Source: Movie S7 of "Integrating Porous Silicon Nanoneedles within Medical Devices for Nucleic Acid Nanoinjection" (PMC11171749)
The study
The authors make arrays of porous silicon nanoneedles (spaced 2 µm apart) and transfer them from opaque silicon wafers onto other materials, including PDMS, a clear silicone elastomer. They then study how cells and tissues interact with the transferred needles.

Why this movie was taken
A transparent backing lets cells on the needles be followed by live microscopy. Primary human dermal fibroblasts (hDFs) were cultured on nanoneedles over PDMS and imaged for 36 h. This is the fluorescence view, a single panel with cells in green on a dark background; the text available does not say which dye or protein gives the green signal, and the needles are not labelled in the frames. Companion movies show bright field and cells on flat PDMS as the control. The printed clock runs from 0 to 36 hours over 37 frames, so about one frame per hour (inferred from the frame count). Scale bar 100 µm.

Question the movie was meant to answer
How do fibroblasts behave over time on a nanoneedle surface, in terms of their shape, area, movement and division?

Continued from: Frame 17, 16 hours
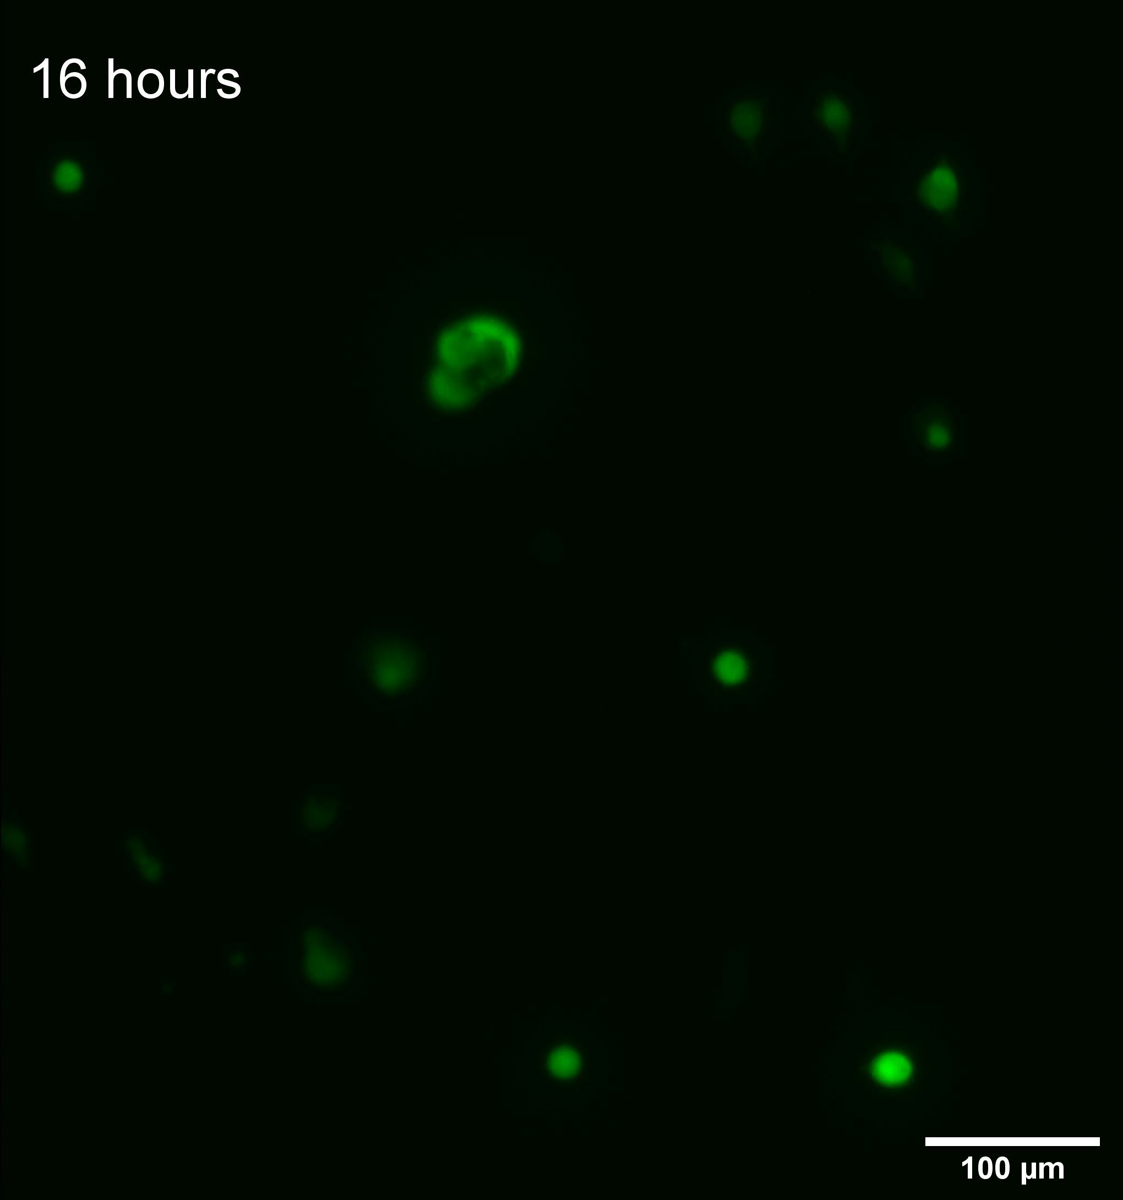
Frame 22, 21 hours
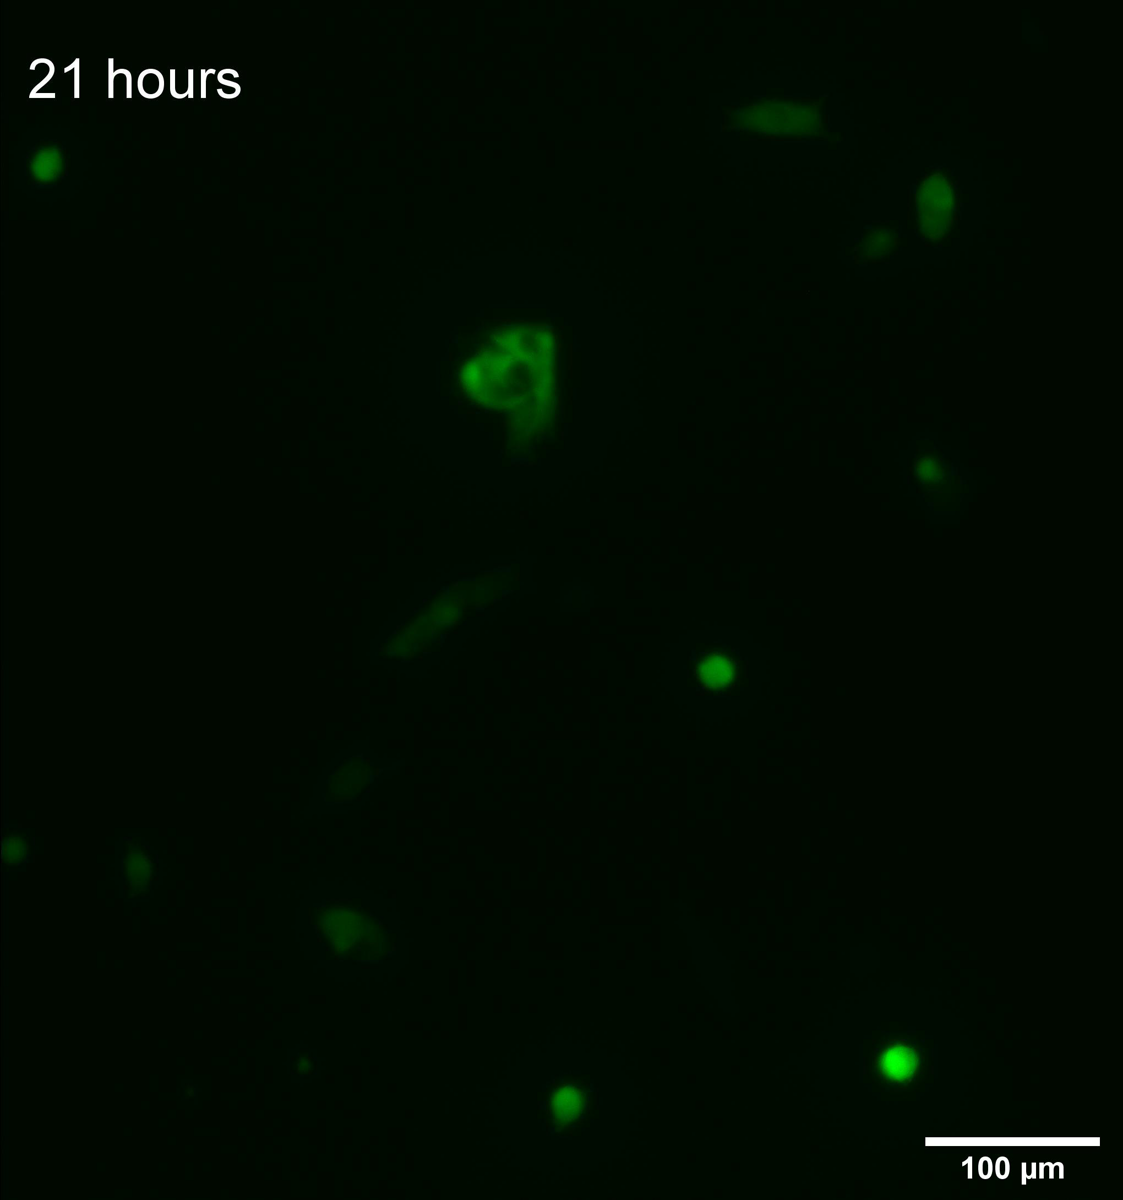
Part of the fibroblast population is now settling into spread shapes, while some bright cells stay round. The blurred round body at mid-left opens into a row of lobes by 17 h, then steadily becomes a dim spindle about 90 µm long by 21 h. Its blur suggests it sat above focus and re-gripped, thinning as it spread. Bright field shows it descending from the earlier doublet, so its lobes do not show division.

At the top, the dim cell that was the upper right spindle extends toward the topmost cell. They touch at 18 h and share one spindle outline, about 55 µm long, by 21 h. The merged body carries about the sum of their signals, so neither was lost; adhesion and alignment are likely, and fusion cannot be judged.

The branched cell stays a single sphere for five hours, too long for ordinary mitosis, so lost adhesion is likelier. The bottom cell re-extends by 20 h, then rounds about 25 µm lower, again toward its lower end.

The large body stays compact until about 18 h, then spreads a thin, straight-edged sheet downward, with rounded compartments still visible beside it, consistent with a cluster. No division is evident.

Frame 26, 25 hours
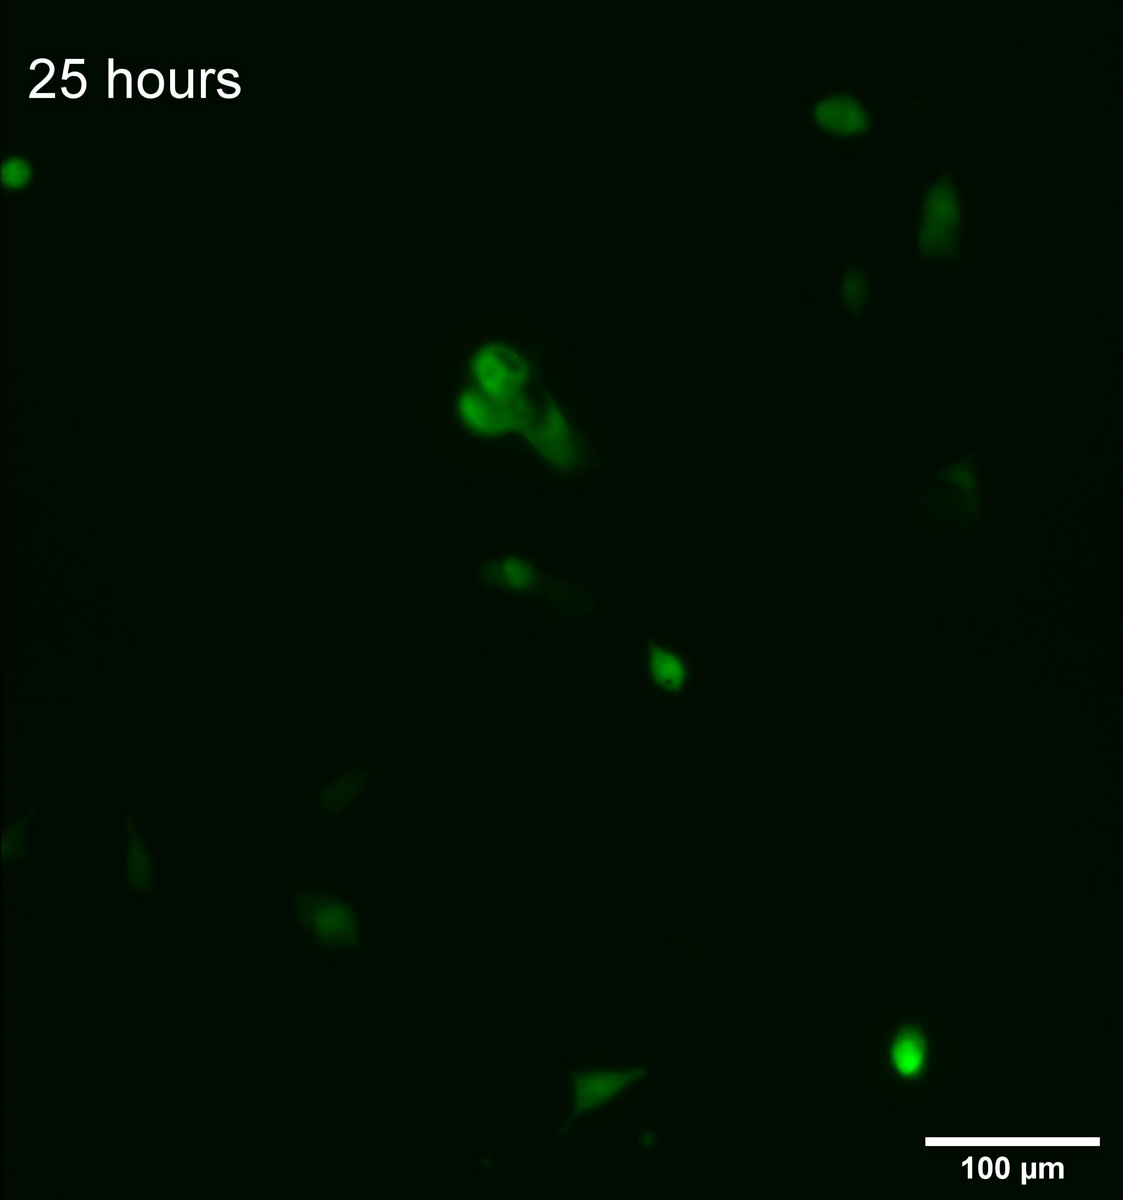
The fibroblasts shift further toward spreading, and even long-rounded cells regain grip. The branched cell stays round through 22 h, puts out two short points at 23 h, moves nearly 30 µm left and is a pointed diamond by 25 h. Re-forming protrusions as one cell supports reversible retraction over mitosis. The bottom cell is triangular by 22 h and still spread at 25 h, about 60 µm between tips, probably held by several adhesions. Compact cells at far right and lower left also thin and extend.

Settling is not universal. The mid-left spindle draws its brighter body toward its upper end by 22 h, beside a dim extension that could be thin cytoplasm or a second cell. The top spindle holds until 24 h, then shortens to about 30 µm toward its right end, as if its left grip failed.

The large body compacts, then by 25 h shows two rounded compartments and a separate-looking wedge. This strengthens the cluster reading, since compartments were visible earlier. No division is evident.

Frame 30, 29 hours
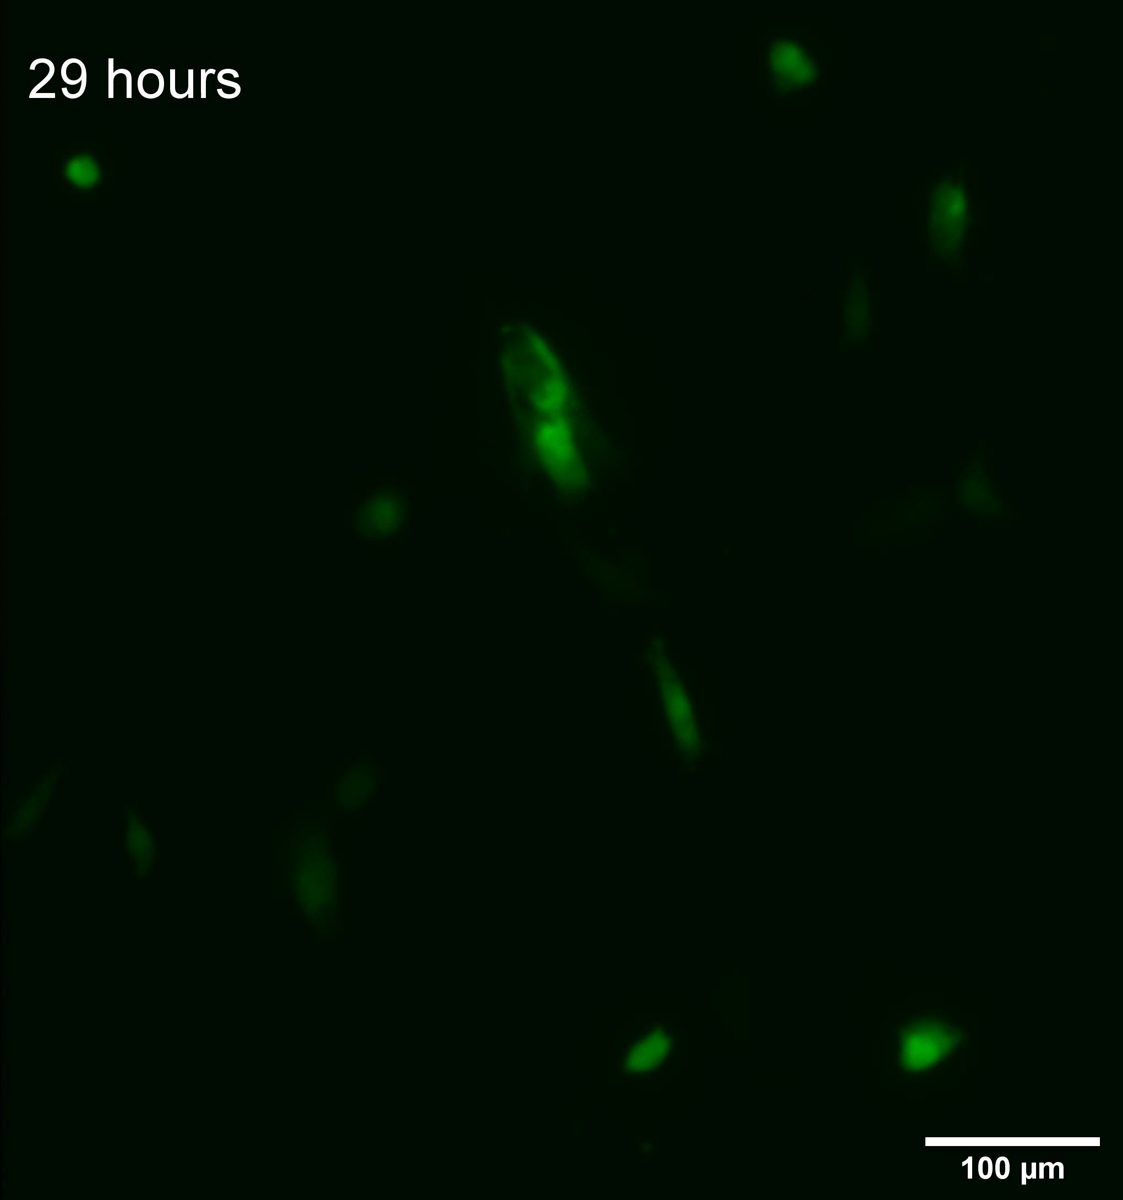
The fibroblasts lean further toward elongation, though individual grips still fail. The branched cell anchors stepwise: by 27 h it has a forked lower foot, at 28 h an upper process, and by 29 h it is a spindle about 75 µm long, shifted roughly 20 µm downward. The foot probably gained traction before tension drew the body out. The long-rounded lower right body becomes a pointed triangle by 28 h, so it too had kept the capacity to adhere.

The mid-left spindle separates between 26 and 27 h. Its bright body jumps about 75 µm away and rounds up, leaving a dim, spread cell behind. At far right, a dim body that long carried a brighter spot becomes a small brighter triangle beside a broad dim sheet. In both places the two parts had unequal signal before they parted, which favours adherent cells letting go over division.

The bottom cell stretches to about 70 µm, then by 29 h rounds toward its upper end, so its earlier lower-end preference was not fixed. The large body's rounded compartments crowd together, then elongate to about 105 µm as two segments, probably cluster cells spreading along a shared axis. No division is evident.

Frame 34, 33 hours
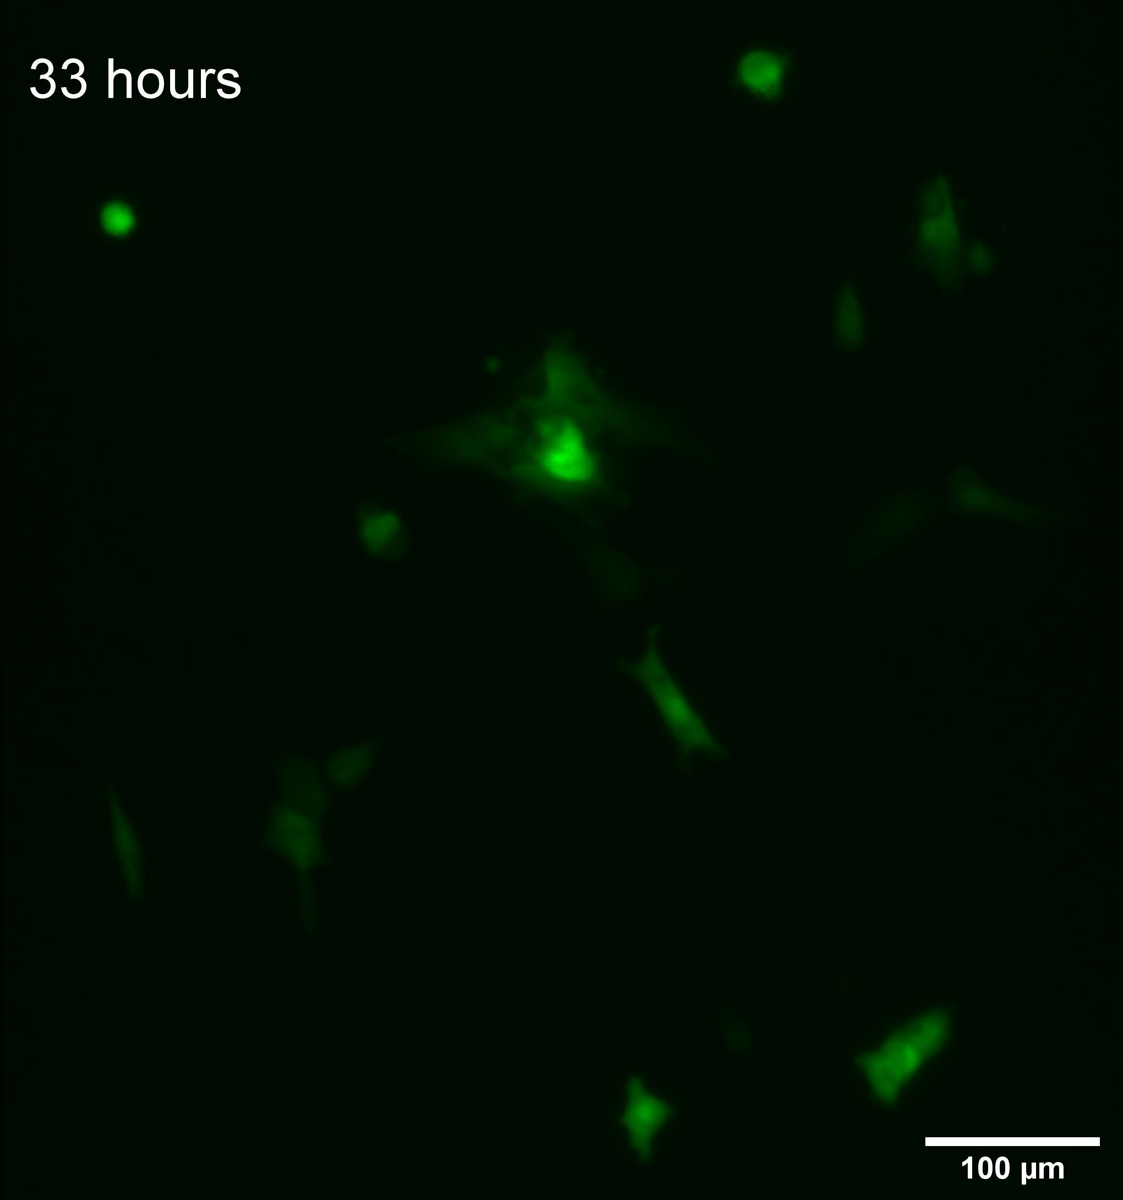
Much of the fibroblast population is now gaining spread area and extra anchor points, although nearly all cells also brighten together at 30 h, which makes thin edges easier to see. The large body holds its two segments through 30 h, widens, then between 31 and 32 h throws out thin sheets to both sides, spanning about 170 µm by 33 h. Probably actin-driven protrusions of several cells gripped in opposing directions while a thick bright core stayed behind, so the shared axis I inferred did not last; cell number remains unclear.

The branched cell keeps its axis and forks at both ends, which may share tension among several adhesions. The lower right body and a dim lower left spindle both lengthen to about 65 µm.

The bottom cell stretches to about 90 µm by 32 h, then shortens to 50 µm, moving about 40 µm downward as if its upper grip failed. The upper left sphere moves similarly far without spreading, suggesting weak attachment.

A bulge beside the upper right spindle becomes a separate small body. Its size argues against an equal division; an overlapping cell or fragment is likelier.

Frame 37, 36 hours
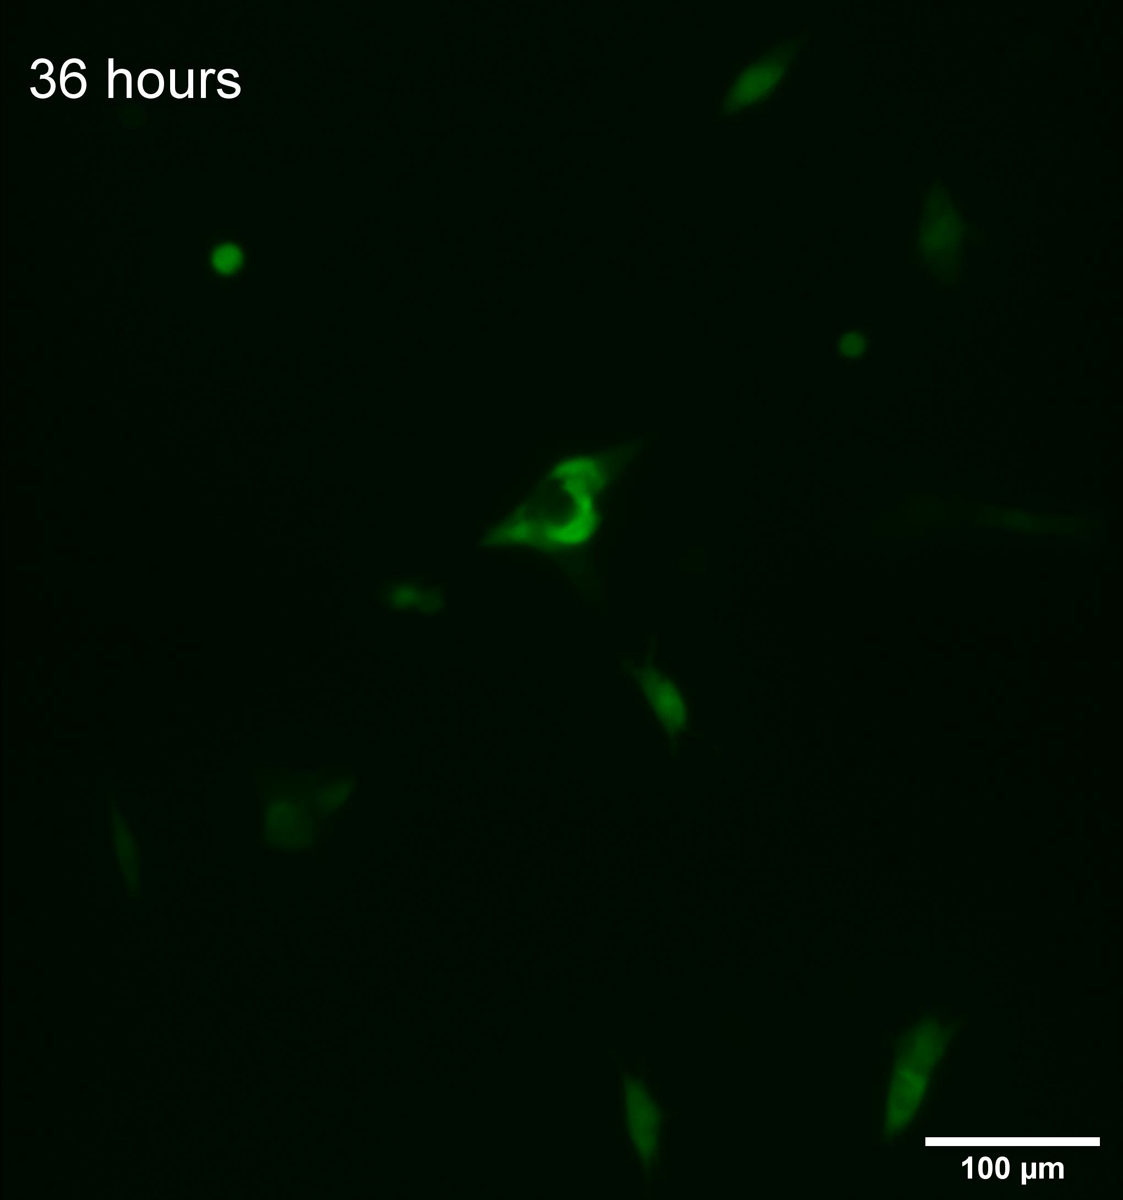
By 36 h the fibroblasts still lose grip abruptly, even after hours of spreading. The large body sheds its right-hand sheet first, then between 35 and 36 h collapses its left sheet and upper part, moving about 45 µm downward. All cells dim together in that hour, which hides thin edges, but bright field also shows a compact clump at the new site. A strand joins it to the small mid-left body, which turns two-lobed and moves about 45 µm the same way, so one pull may have carried both; that body was already unevenly bright, so division is unproven. Myosin tension probably drew the clump in as its upper adhesions failed. It ends as a bright curved band around a dim hollow, as at 16 h.

The branched cell shortens in the same hour from about 85 to 50 µm, leaving threads at its ends; forked anchoring did not secure it as I suggested. By contrast, the top rounded body and the star-shaped bottom cell become spindles by 34 h and hold, and at far right the brighter cell draws out into a thin spindle about 90 µm long.

A small upper right spindle rounds by 34 h. The upper left sphere shifts about 65 µm without visible processes, suggesting weak attachment or drift. Across 36 h, these fibroblasts spread and move reversibly, with no clear division.

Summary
Fibroblasts move by a cycle: actin-driven protrusions extend, integrin adhesions grip, myosin tension pulls the body, and weaker adhesions release. On this needle bed the cells ran the cycle reversibly and mostly out of step, apart from several rounding together at 3–4 h. This molecular account comes from other work; the movie shows only shape and position.

At 0 h the population mixed rounded, branched and spindle cells, with one multicellular clump. Through about 16 h cells repeatedly extended and then rounded up, often toward one end, as if the opposite grip had failed. The branched cell stretched to about 90 µm at 13–14 h, collapsed by 15 h and stayed round until about 22 h. From 21–24 h the balance shifted toward spreading: the median aspect ratio, 1.2–1.6 until 23 h, stayed near 1.7–2.1 afterwards. The branched cell re-extended by 29 h, and the lower right pair re-spread by 28 h. By 36 h most bodies were elongated, with at least two still spheres. Collapse persisted, as the clump lost its 170 µm spread by 36 h.

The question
The movie answers this partly. Shape and movement are clearest: fibroblasts on needles polarise, retract, re-spread and shift by tens of micrometres between hourly frames, well beyond the field's own drift of about 6 µm. Labelled area stays near 2% of the field through about 29 h and reaches 3.6% at 34–35 h; a shared brightening at 30 h and dimming at 36 h exaggerate these changes.

The flat-PDMS companion differs. Its cells start rounder or clumped, yet by 8 h the labelled area has nearly doubled (2.3 to 4.3% of the field) and the median aspect ratio is 2.1, against 1.25 on needles. By 16 h it is 3.3, with several bodies over 100 µm; on needles none exceeds 100 µm at 16 h apart from the clump's processes an hour earlier. Flat-surface clumps open into many spindles from about 4 to 12 h, whereas the needle clump spreads widely only after 31 h. This fits slower, less stable spreading on needles, but it is one field each, and seeding stage and labelling may differ.

I saw no clear division on needles; separate labelled bodies fell from 18 to 12, mainly through contact, overlap and dimming. Hourly imaging can catch a division: on flat PDMS a spindle becomes a bright doublet at 32 h and two spreading cells by 33 h. The authors report dividing cells on needles, and bright field shows cells here with almost no label, so one field gives no rate.

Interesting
First, two cells re-spread along thin threads left after retraction (the branched cell at 8–9 h, the bottom cell at 12–13 h). Retained adhesions may act as a positional memory, but bright field shows both cells on cracks in the needle layer, and another spindle lay along a crack at 9 h. Grooves align fibroblasts (PMC2995739), so crack guidance is an equal contender. Compare crack-free and cracked regions, image paxillin and membrane every minute, and cut threads by laser.

Second, rounding lasting hours was reversible in the branched cell (15–22 h) and the lower right pair (about 10–28 h). Partial loss of adhesion is enough to make interphase cells round up actively through actomyosin (PMC10165398), so weak adhesion is likelier than mitosis or death. I am confident that they recovered, but not of the cause; imaging stress is an alternative. Add nuclear and viability markers, and vary light dose and matrix coating.

Third, the clump stayed cohesive for about 30 h and repeatedly formed a bright band around a dim hollow (16 and 36 h). If adhesion to needles is weak, cell–cell adhesion may win, keeping the clump together. Confidence that it is several cells is high, from bright field; that cells wrap or engulf neighbours, low. Use two-colour mixed cells, nuclear dye, cadherin blocking and confocal stacks.

